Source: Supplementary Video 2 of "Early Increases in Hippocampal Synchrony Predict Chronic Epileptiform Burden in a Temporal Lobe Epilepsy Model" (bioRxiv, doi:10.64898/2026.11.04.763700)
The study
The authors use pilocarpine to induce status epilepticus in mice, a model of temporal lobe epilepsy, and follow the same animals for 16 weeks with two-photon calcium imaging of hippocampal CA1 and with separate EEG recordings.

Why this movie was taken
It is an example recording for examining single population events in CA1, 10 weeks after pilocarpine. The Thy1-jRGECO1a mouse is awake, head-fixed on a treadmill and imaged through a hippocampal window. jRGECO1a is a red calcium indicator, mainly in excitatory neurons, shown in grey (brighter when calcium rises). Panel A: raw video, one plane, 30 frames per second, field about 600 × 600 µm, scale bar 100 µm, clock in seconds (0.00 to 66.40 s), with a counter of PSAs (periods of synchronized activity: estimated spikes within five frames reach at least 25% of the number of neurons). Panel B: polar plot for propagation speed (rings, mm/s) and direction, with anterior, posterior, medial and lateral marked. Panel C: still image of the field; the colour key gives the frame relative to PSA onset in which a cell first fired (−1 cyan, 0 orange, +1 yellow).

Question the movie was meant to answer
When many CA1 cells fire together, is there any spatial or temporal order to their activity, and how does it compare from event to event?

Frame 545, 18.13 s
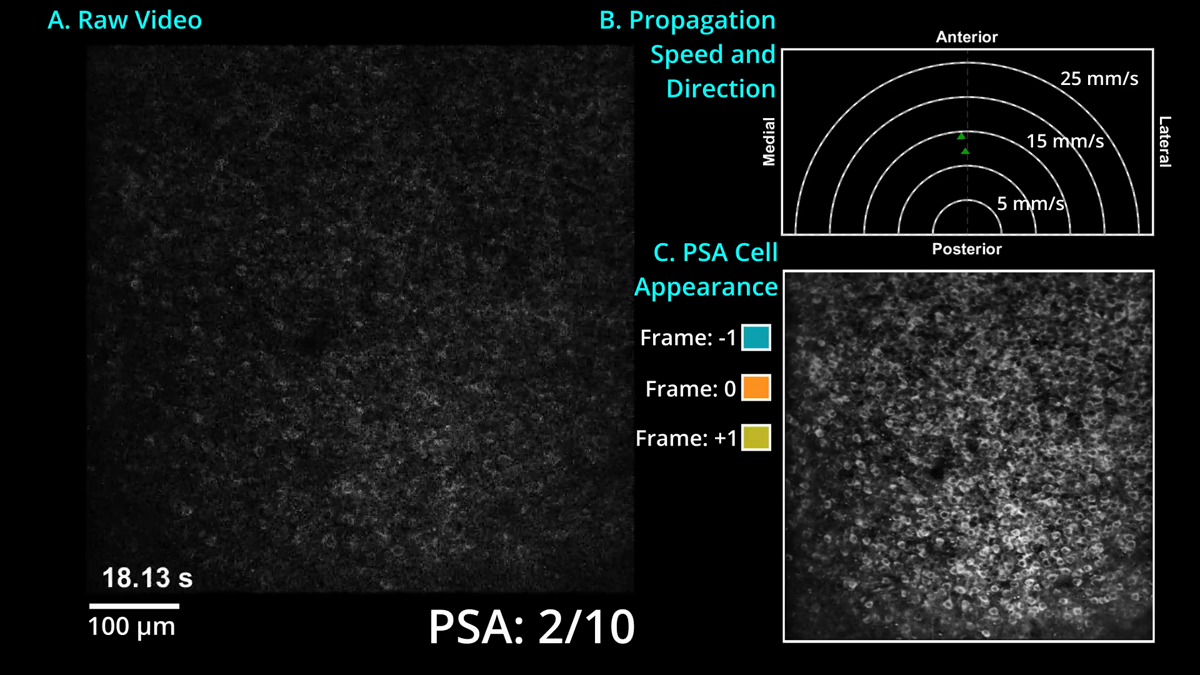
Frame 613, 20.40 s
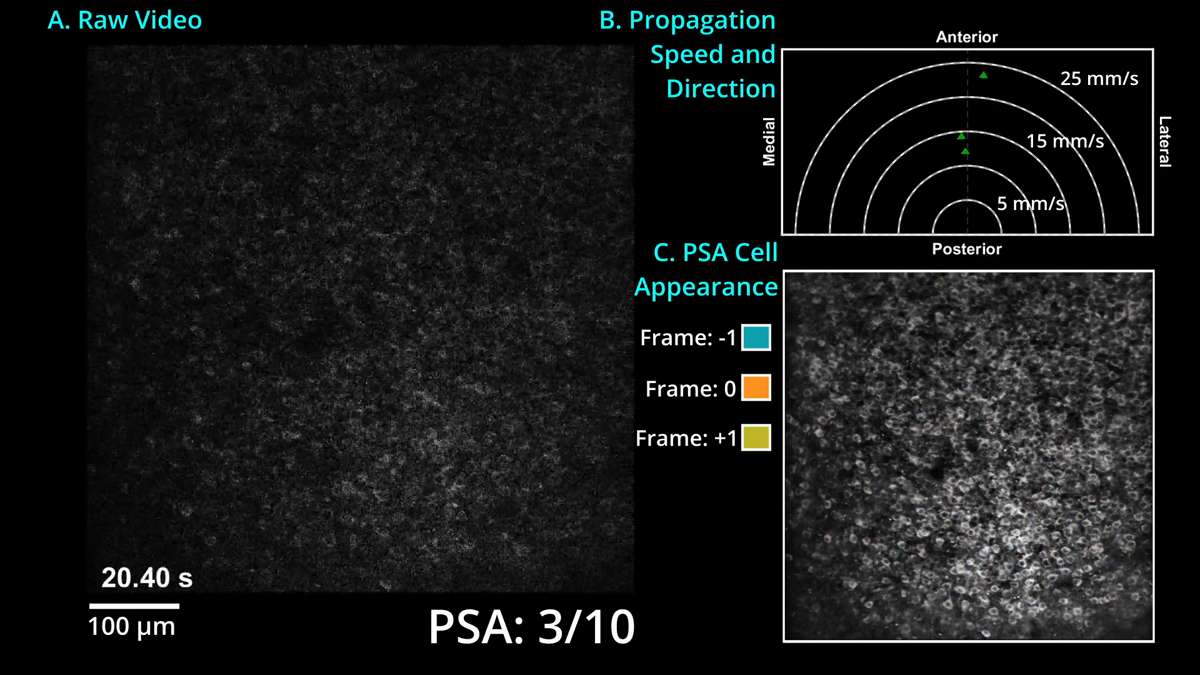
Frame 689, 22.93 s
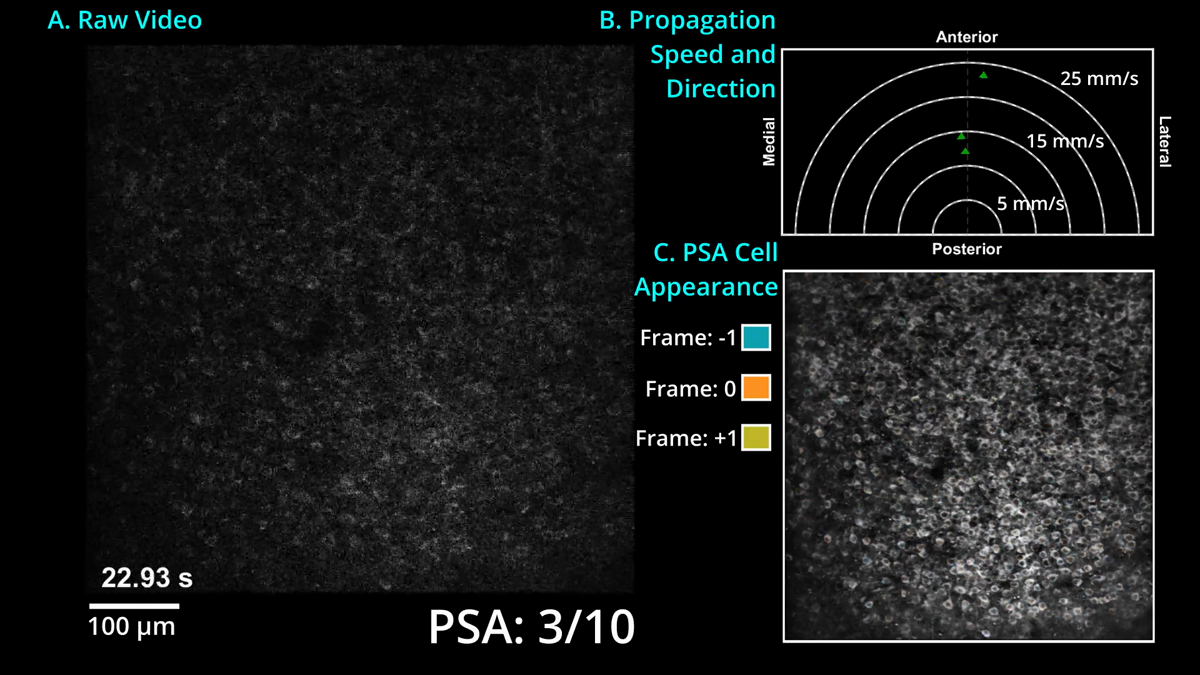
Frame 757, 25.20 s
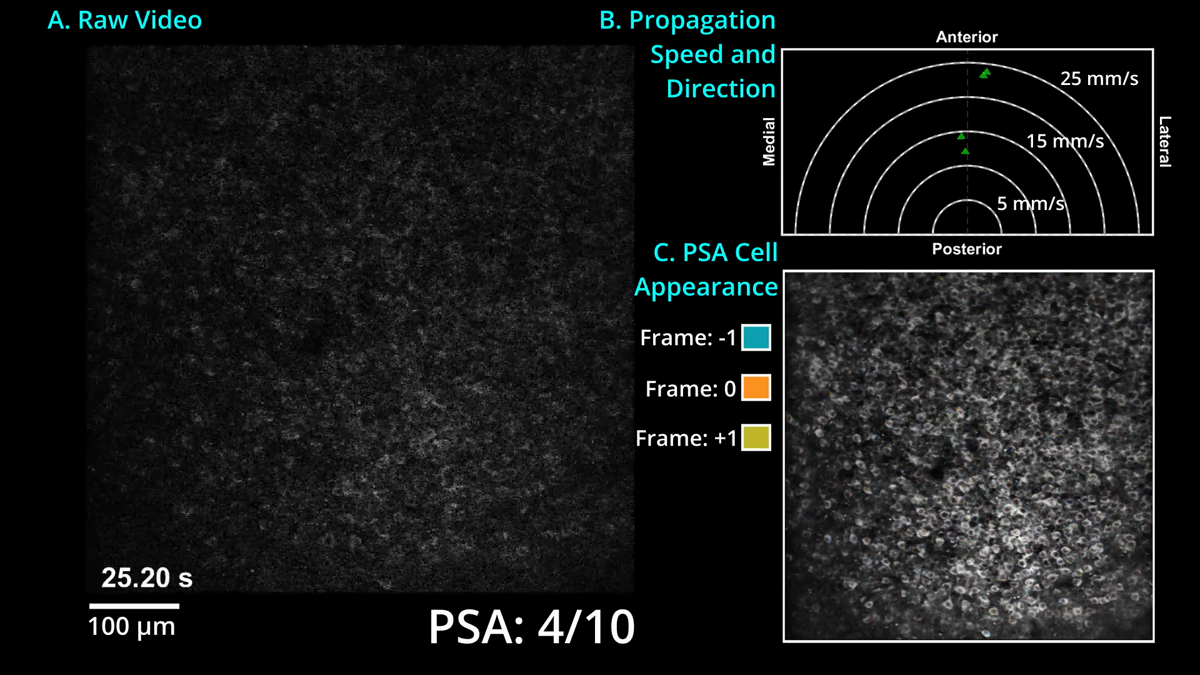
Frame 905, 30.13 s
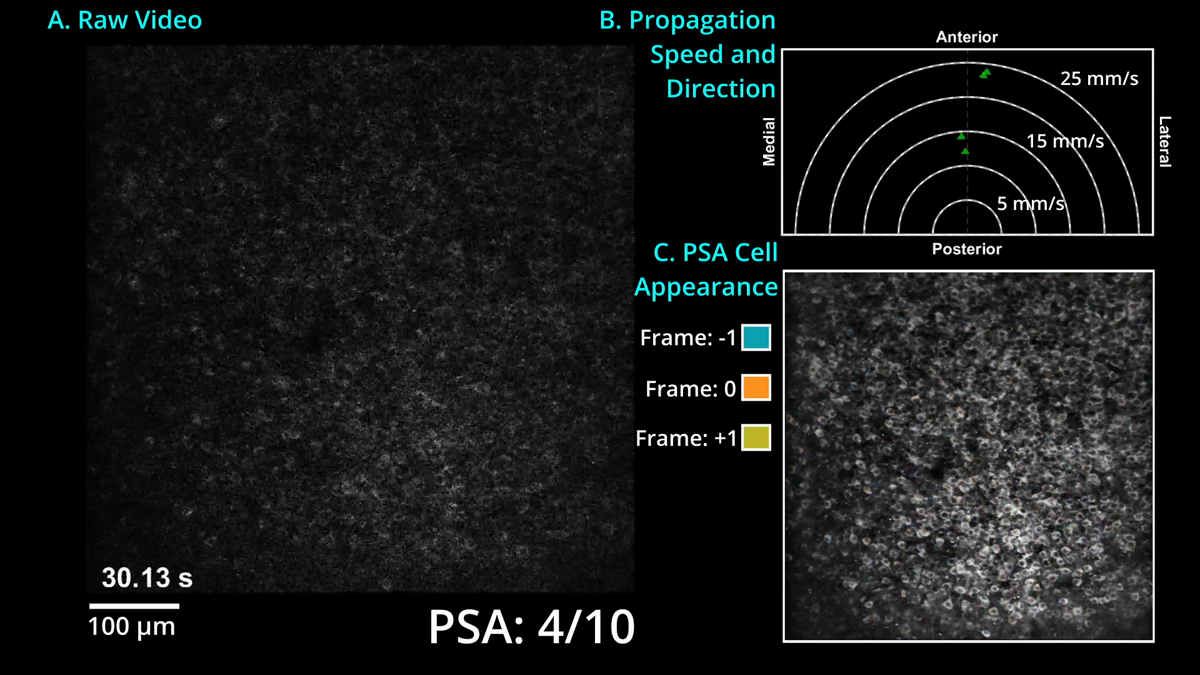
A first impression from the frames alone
A recurring distributed cell set is co-active between population events without igniting the layer. Seen: overlapping members brighten together at about 16-17.5, 26.8-27.3, 28.9-29.6, 34.0-34.8, 40.5-41.1, 41.7-42.3, 46.0-46.5, 52.5-52.9, 53.5-53.9 and 60.1-60.9 s while neighbours stay dim. The earlier trace analysis found a mean quiet-period correlation of about 0.6, against at most 0.11 when shifted in time. Bouts last about half a second or more, longer than a single sharp wave in other work. Inference: this could be a second mode of synchrony in the epileptic CA1, such as a stable assembly, cells following locomotion, or a few indicator-expressing interneurons. The PSA count does not capture it.

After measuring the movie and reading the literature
Movement-linked cell set co-fires between epileptic population bursts
In one recording from one epileptic mouse, eleven scattered hippocampal spots repeatedly light up together between the whole-layer bursts, and 5 of the 7 flashes that could be cleanly tested came with brain movement, so they look more like ordinary movement-linked cells than a second form of epileptic synchrony.

What cannot be tested comes first. No treadmill trace, cell-type marker or EEG accompanies this movie, so walking, inhibitory identity and any epileptic role remain inference. The weak response of these cells to population events was tested in two other sessions and repeated in neither.

What is seen is clear. Between the ten population events, eleven spots spread over the field brighten together again and again, in 15 bouts. Their mean correlation is 0.51, while 5,000 random draws of eleven from the other active spots never exceed 0.14. The cells gain up to 50 grey levels as nearby tissue gains at most three. The first reader's observation stands.

The bouts accompany small brain movements. Row jitter, with active spots masked, and wobble of the lower image edge both follow the set (r 0.57 and 0.52; none of 2,000 shifts reached either). Five of seven cleanly testable bouts stand above control windows on each measure. Ten of eleven members follow movement, and 18 of 19 other active spots do not. Two bouts show no clear motion, and the top and right image edges do not follow. Image match does not change in bouts, which argues against focus shift. The reader's alternative, cells following movement, is therefore favoured.

During population events the set is mixed. Six of eleven members rise no more than their surroundings, against two of 19 other active spots; the remaining five respond. One member has evident horizontal processes. A few interneurons are possible, but movement-tuned pyramidal cells are about as likely.

The idea of a second epileptic mode is not supported. Co-active sets larger than shuffled occur in all six longitudinal sessions after detrending, baseline included, although the motion link is absent in four of them.

The paper partly contains this. Its supplementary map of firing outside events has about six outliers among 650 cells, and by eye five coincide with set members. The passages read do not comment on them or on their co-firing. Absence from the movie's coloured map is not special to the set: five of eleven members, but also nine of 19 others.

Movement-linked CA1 interneurons are established in healthy mice. What remains is narrow: in one epileptic field, some movement-linked cells barely join the population events. Treadmill speed, the full 200-s recordings and post hoc staining would decide it.

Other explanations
1. Axial or registration artefact (about 7%). For: bouts accompany motion. Against: masked-field match to reference is equal in and out of bouts (0.903, 0.903), in-plane residual at most 0.35 px, and 18 of 19 other spots do not follow. Not excluded for very local tilt.

2. Shared neuropil (about 2%). Against: surround gains at most 3.2 grey levels.

3. Ordinary pyramidal cells that follow movement or state (about 40%, as likely as interneurons). For: mainly excitatory promoter; several ring-shaped somata; 5 of 11 respond in PSAs; the paper's masks include some members. Against: 6 of 11 barely respond in PSAs; horizontal processes on one.

4. A second, epilepsy-specific synchrony mode, the reader's lead idea (about 5%). Against: sets exist at baseline and in the latent phase.

5. Low PSA response is optical: thin or out-of-plane members swamped by neighbours (about 50% for that sub-claim). For: 0 of 2 other sessions repeat it; the paper's masks at members 3, 4, 9, 8, 23, 27 are coloured in 7-10 of 10 PSAs. Against: the same members are bright and distinct in bouts; no neuropil correction was applied by the authors, so colouring may be neighbours' light.

6. CCK-type cells active at rest (about 3%): wrong sign for the motion link.

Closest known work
Nearest opened: PMC10808551 (passages): in healthy mice 63.7% of CA1 PV and 56.6% of SOM interneurons rise with running speed. Same: movement-linked CA1 cells. Differs: identified cells, measured speed, no epilepsy.
PMC6850773 (passages): CA1 SOM/PV interneurons, many positively correlated with locomotion; cites Arriaga & Han 2017 'Dedicated hippocampal inhibitory networks' (not opened).
PMC6428725 (passages): horizontal oriens/alveus interneurons more active in locomotion.
PMC11554531 (passages): CCK basket cells silent in locomotion, opposite sign.
PMC13393760 (passages): NDNF interneurons are recruited in interictal spikes and seizures; opposite, in cortex.
PMC6181368 (passages): Thy1-jRGECO1a lines; does not settle interneuron labelling.
PMC13400744 (abstract only): a subset of CA1 place cells follows behaviour in immobility; supports the pyramidal rival.
Muldoon et al. (only as cited in the source, text beside offset 49333): 33% of oriens and 0.6% of pyramidale cells recruited.
Left as new: only that, in one epileptic field, 6 of 11 movement-linked members barely respond in PSAs.

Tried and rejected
Rejected: neuropil, chance selection of cells, whole-field focus change. PSA trigger: pre-PSA set activity ran from -0.26 to 1.65, and 4 of 10 PSAs had about none.
Corrected: (a) first PSA percentiles used comparison cells chosen by PSA brightness, replaced; (b) first panel C alignment used a wrong crop, redone with match 0.97; (c) I earlier used absence from panel C as support; 9 of 19 other spots are absent too, so dropped; (d) I earlier said the paper does not show it; Supp. Fig. 5e partly does.
Unfavourable results kept: raw residual shifts barely follow the set (dy r 0.14, dx -0.04), masked-field brightness falls slightly with it (r -0.22); 4 of 6 Video 1 sessions lack the motion link; 0 of 2 repeat the weak PSA response; 2 of 19 non-set spots also show it.
Not run: cell matching across Video 1 sessions.

